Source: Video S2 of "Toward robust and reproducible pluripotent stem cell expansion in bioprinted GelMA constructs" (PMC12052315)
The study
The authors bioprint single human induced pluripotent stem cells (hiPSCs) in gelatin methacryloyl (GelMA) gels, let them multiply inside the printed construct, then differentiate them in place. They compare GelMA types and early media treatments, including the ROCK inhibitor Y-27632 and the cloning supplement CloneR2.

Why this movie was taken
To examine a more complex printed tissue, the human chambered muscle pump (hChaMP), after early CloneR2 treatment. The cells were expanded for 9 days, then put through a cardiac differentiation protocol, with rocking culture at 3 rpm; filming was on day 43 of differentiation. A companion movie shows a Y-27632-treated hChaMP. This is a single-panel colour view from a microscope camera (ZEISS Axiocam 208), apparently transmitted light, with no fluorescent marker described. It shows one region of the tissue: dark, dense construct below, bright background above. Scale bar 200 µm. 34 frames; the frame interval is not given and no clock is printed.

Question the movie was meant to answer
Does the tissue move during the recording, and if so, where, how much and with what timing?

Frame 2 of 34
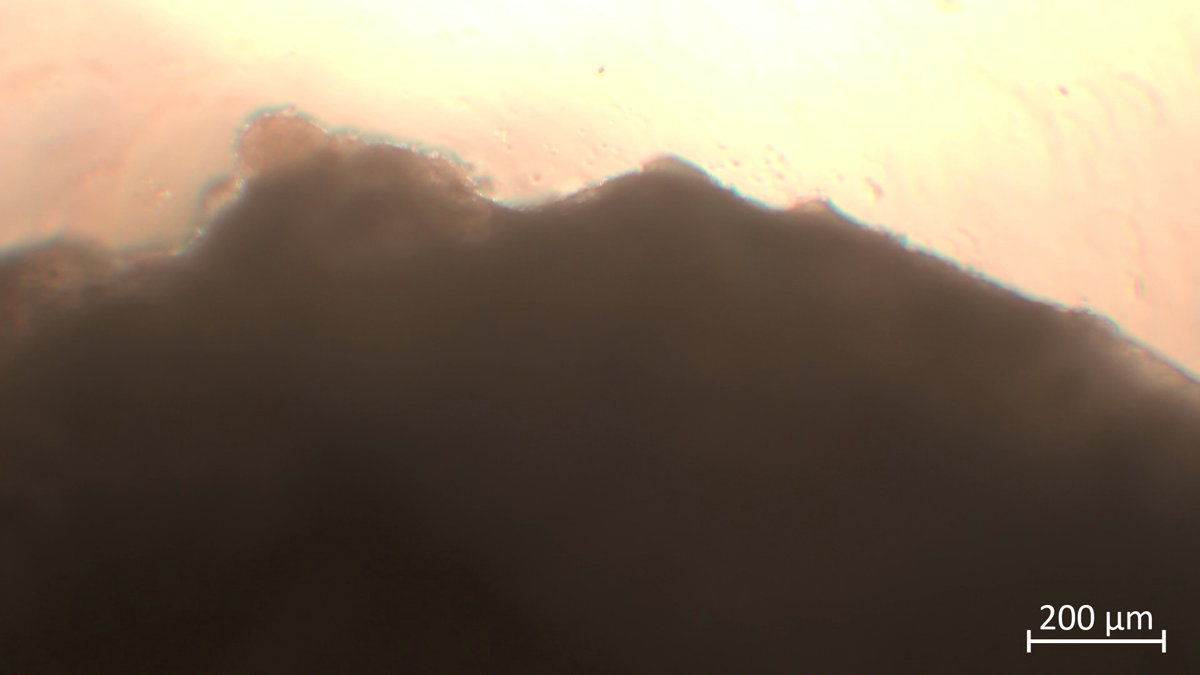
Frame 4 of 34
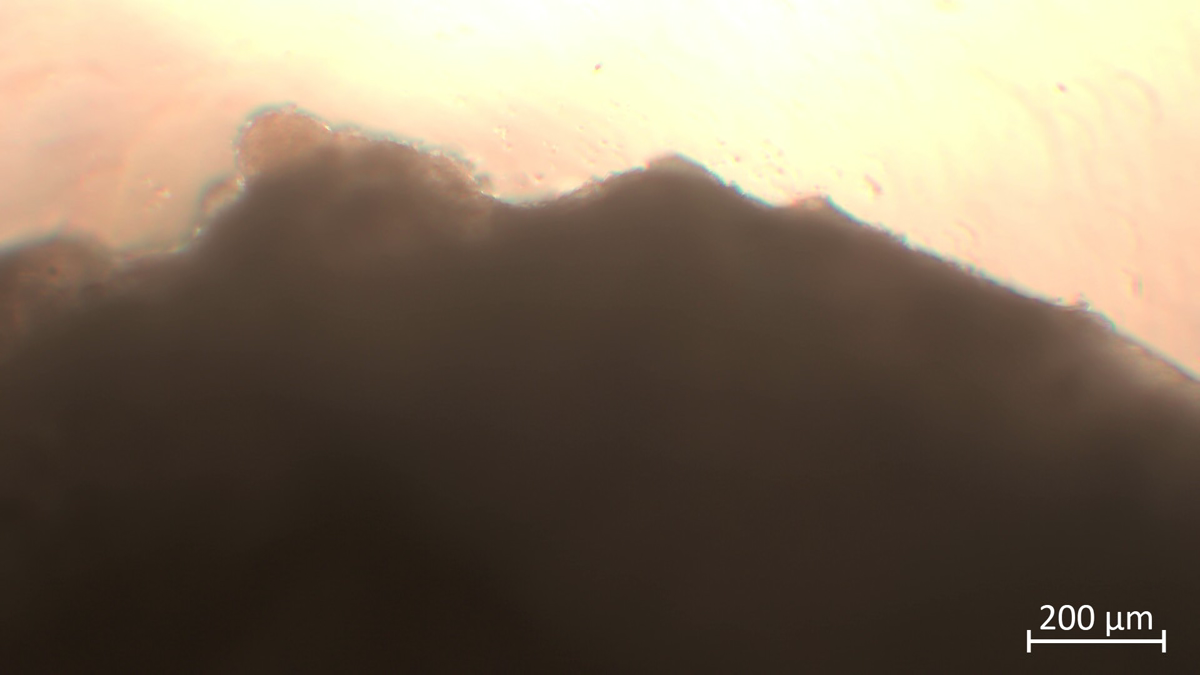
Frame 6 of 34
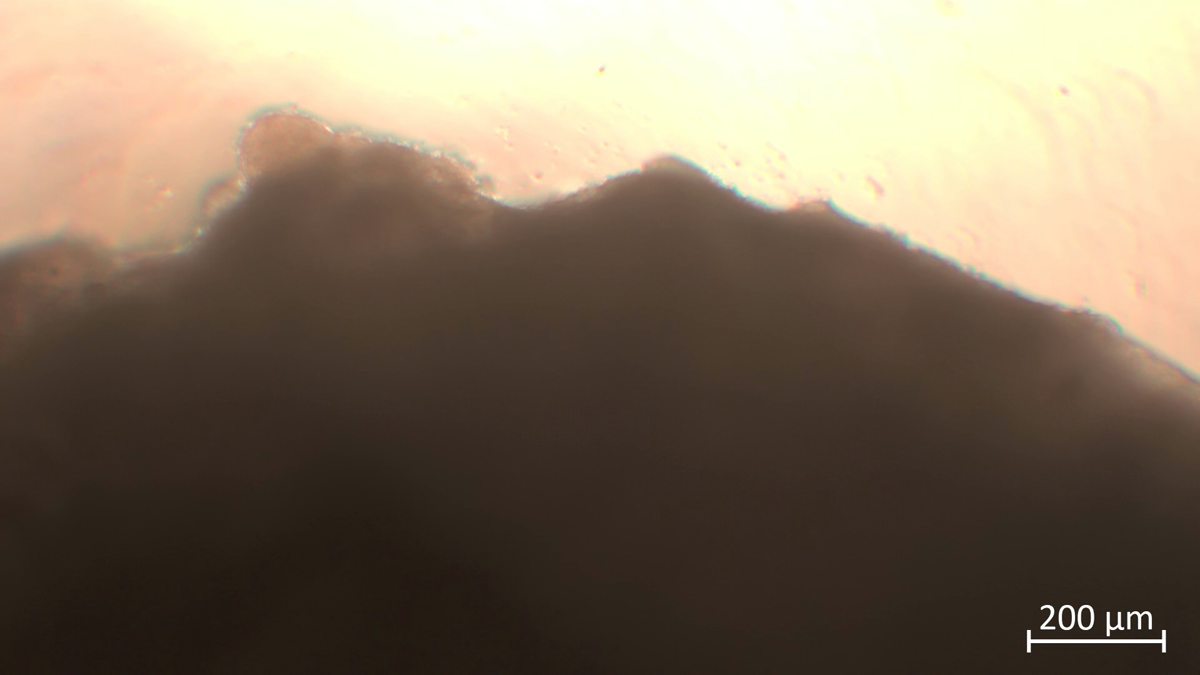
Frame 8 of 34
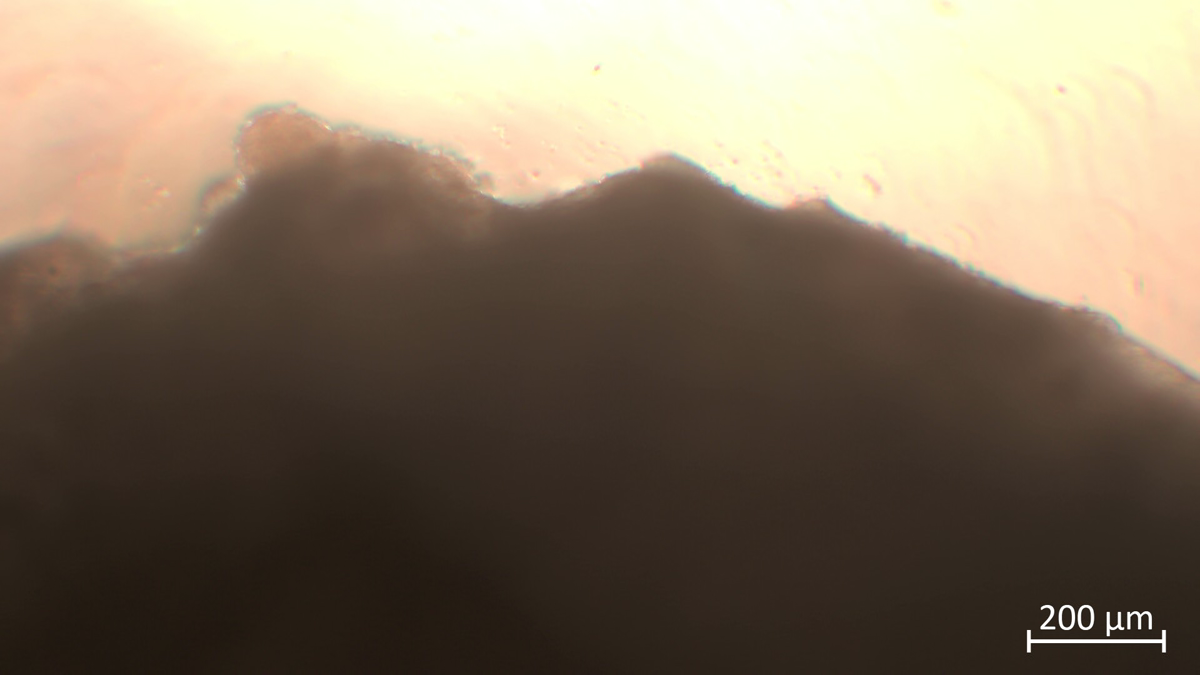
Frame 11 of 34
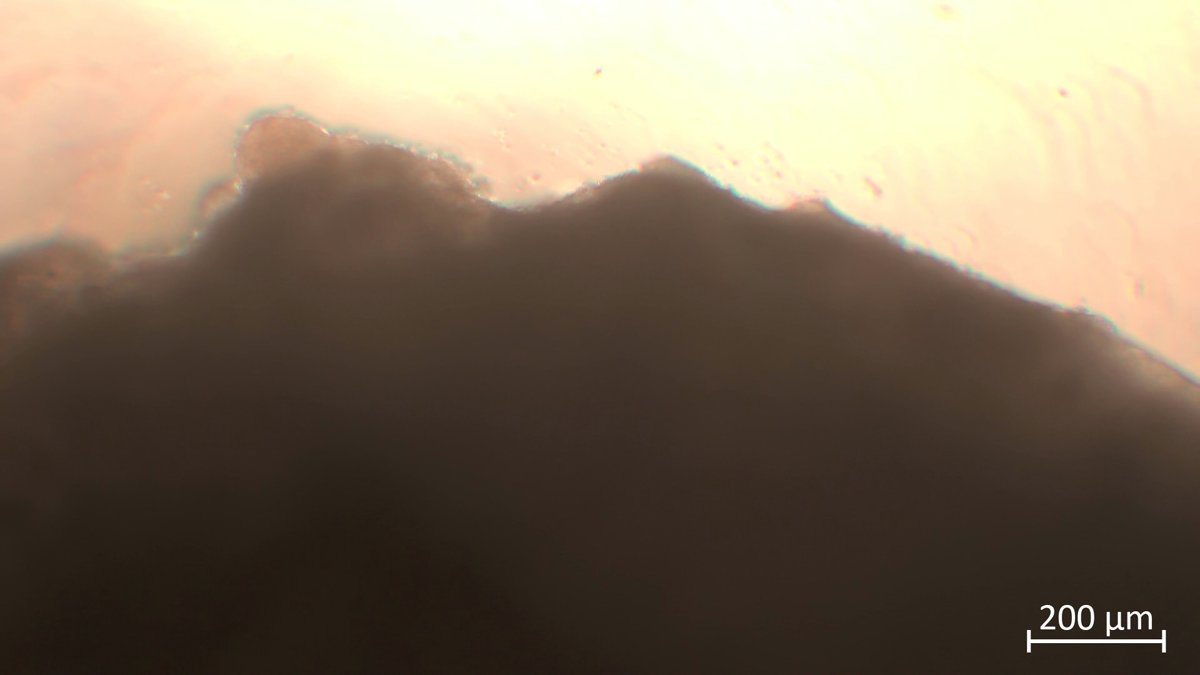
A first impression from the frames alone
A local patch contracts once for every two swings of the whole edge. Seen: the whole margin settles inward at about frames 2, 6, 11, 15, 19, 24, 28 and 32 (mean about 4.3 steps). The peak-bump gap closes from frames 3, 12, 21 and 29 (mean about 8.7 steps), each time one step after every second settling. Given integer sampling, the 4- versus 5-step and 8- versus 9-step variation fits one steady rhythm locked 2:1. Established: cardiac tissue can show 2:1 conduction block or mechanical alternans when one region recovers more slowly than its pacemaker fires. Inference: the patch follows every second activation, or two regions of the construct beat in turn and each moves the whole edge. The background describes neither. Only four local cycles were recorded, and a non-biological source for the shared swing is not excluded.

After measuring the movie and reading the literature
One patch shortens on every second tissue swing
In one movie of a bioprinted mini heart-muscle chamber the edge pulls in eight times, but one stretch about 200 µm long visibly shortens only on every second pull (four of four large pulls, none of four others), so this region is not moving uniformly, although the movie cannot say why.

What cannot be tested comes first: the movie has no clock and no electrical or calcium signal, and holds about four slow cycles from one construct. Cause and mechanism are therefore open.

What is seen is clear. The edge of the printed heart chamber (bottom tip, Fig. S14) pulls inward eight times, about every 4.3 frames. The stretch between the central peak and the bump on its right shortens after four of four pulls in one alternating set and none of four in the other. Two tracking methods and an edge-height measure agree on the timing. Shuffled data never matched the rhythm and injected motion was recovered. Shortening is about 12 µm by template tracking, though the sloping edge may inflate it. Tissue on both sides lengthens meanwhile, so this is local deformation.

The first reader's picture needs correcting. The slow rhythm is not limited to the patch: in seven of ten edge segments the first pull of each pair was larger in all four pairs. In three segments, including the patch's own middle, vertical motion was about equal on both pulls. The difference between large and small pulls also faded in most segments.

Muscle answering every second activation is my leading account, at about 40%. Pull spacing is compatible with one pacemaker. Against it, the smaller pulls have their own repeatable shape rather than being weak copies, and deform the edge no more than rest frames do. Two regions contracting in turn (30%) fits the two shapes. One longer cycle with contraction and recoil, or an aliased faster beat (25%), fits because a single 8.66-frame cycle predicts unseen frames as well as two free rhythms (both 0.89). A steady 4.33-frame beat alone predicts much less (0.66), so coarse sampling of such a beat is not the cause. Shake or sloshing (5% as sole cause) may add to the shared swing, since motes sway too and no certain fixed mark exists.

The companion Y-27632 construct showed no comparable patch, but its timing is too ambiguous to serve as a test. Nothing here can be attributed to CloneR2.

The paper calls both constructs synchronous and plots no motion in what I examined. The nearest work opened reports alternating contractions in drug-treated stem-cell heart sheets. What remains new is one local example in an untreated printed chamber. Fast calcium or voltage imaging across the patch would decide between the accounts.

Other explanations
(1) Two regions contracting in turn, each once per 8.66 frames and each dragging the edge: about 30%. FOR: A and B have distinct repeatable shapes, correlation -0.31. AGAINST: near-half-cycle spacing is not required by this, but 7 intervals resolved to a few tenths of a frame do not exclude it.
(2) One activation per 8.66 sampled frames with two excursions (contraction then recoil), or a faster beat aliased to that: about 25%. FOR: single-cycle model explains 90% of patch motion and predicts held-out frames at 0.89; S1 twitches last about one frame. AGAINST: two nearly evenly spaced inward peaks are unusual for one twitch (inference). Plain aliasing of a steady 4.33-frame beat cannot create the alternation: no harmonic falls at 0.1155 and sampling phase would repeat every three beats (inference; 4.33-only held-out R2 0.66).
(3) Stage shake or medium slosh as the whole story: about 5%. The scale bar is an overlay and no certain dish-fixed mark exists; motes sway with the tissue, one by more than the edge (2.4 px). Against: vertical 4.3-frame amplitude is 0.34 px at a left speck cluster and 1.2-1.4 px on nearby tissue, although its horizontal amplitude (1.0 px) is close to the tissue's; the patch deforms locally. Slosh or shake may still contribute to the shared swing.

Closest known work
Nearest: PMC11666346 (opened at passages): alternating large and small contractions in hiPSC-cardiomyocyte sheets under isoproterenol, including spontaneous beating. Same: every-second-beat mechanics. Differs: drug-induced, and not described there as a local shortening patch beside other muscle. PMC12900431 (opened at passages): 2:1 locking between pacemakers in patient data and models built on hiPSC-CM spheroid responses; differs: not a bioprinted tissue. PMC11458432 (opened at passages): regionally in- and out-of-phase alternans in stimulated engineered cardiac tissue on hydrogels; differs: imaging of stimulated tissue. PMC8828044 (opened at passages): asymmetrically paced engineered tissue, no 2:1 in the passages returned. PMC13336075 (opened at passages): in situ differentiated bioprinted tissue beating at about 0.8 Hz, no regional 2:1 in the passages returned. PMC8210857 (id recalled from memory for the original hChaMP paper): not in the open collection, so not checked. Left as new: a local patch in an untreated, apparently unpaced printed chamber, one example.

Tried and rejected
My first draft put the closure at 'about 6 µm'; template tracking gives about 8 px, 12 µm, with slope inflation possible. The first draft also called the pattern stable; the A-B contrast shrinks in most segments. Frame differences showed no repeated frames but no regional information. Box registration suffers from edge sliding. Bright-run widths measured the flank, not the notch, and crashed. Small-window bump tracking drifted -6 px; replaced in a check. Base periods at 0.442 and 0.058 cycles/frame fit nearly as well in the 4-harmonic scan because multiples land on the same lines. Right-flank horizontal deformation at every swing not used: vertical motion leaks into it. S1 period: 0.2035 and 0.4075 cycles/frame not distinguishable.

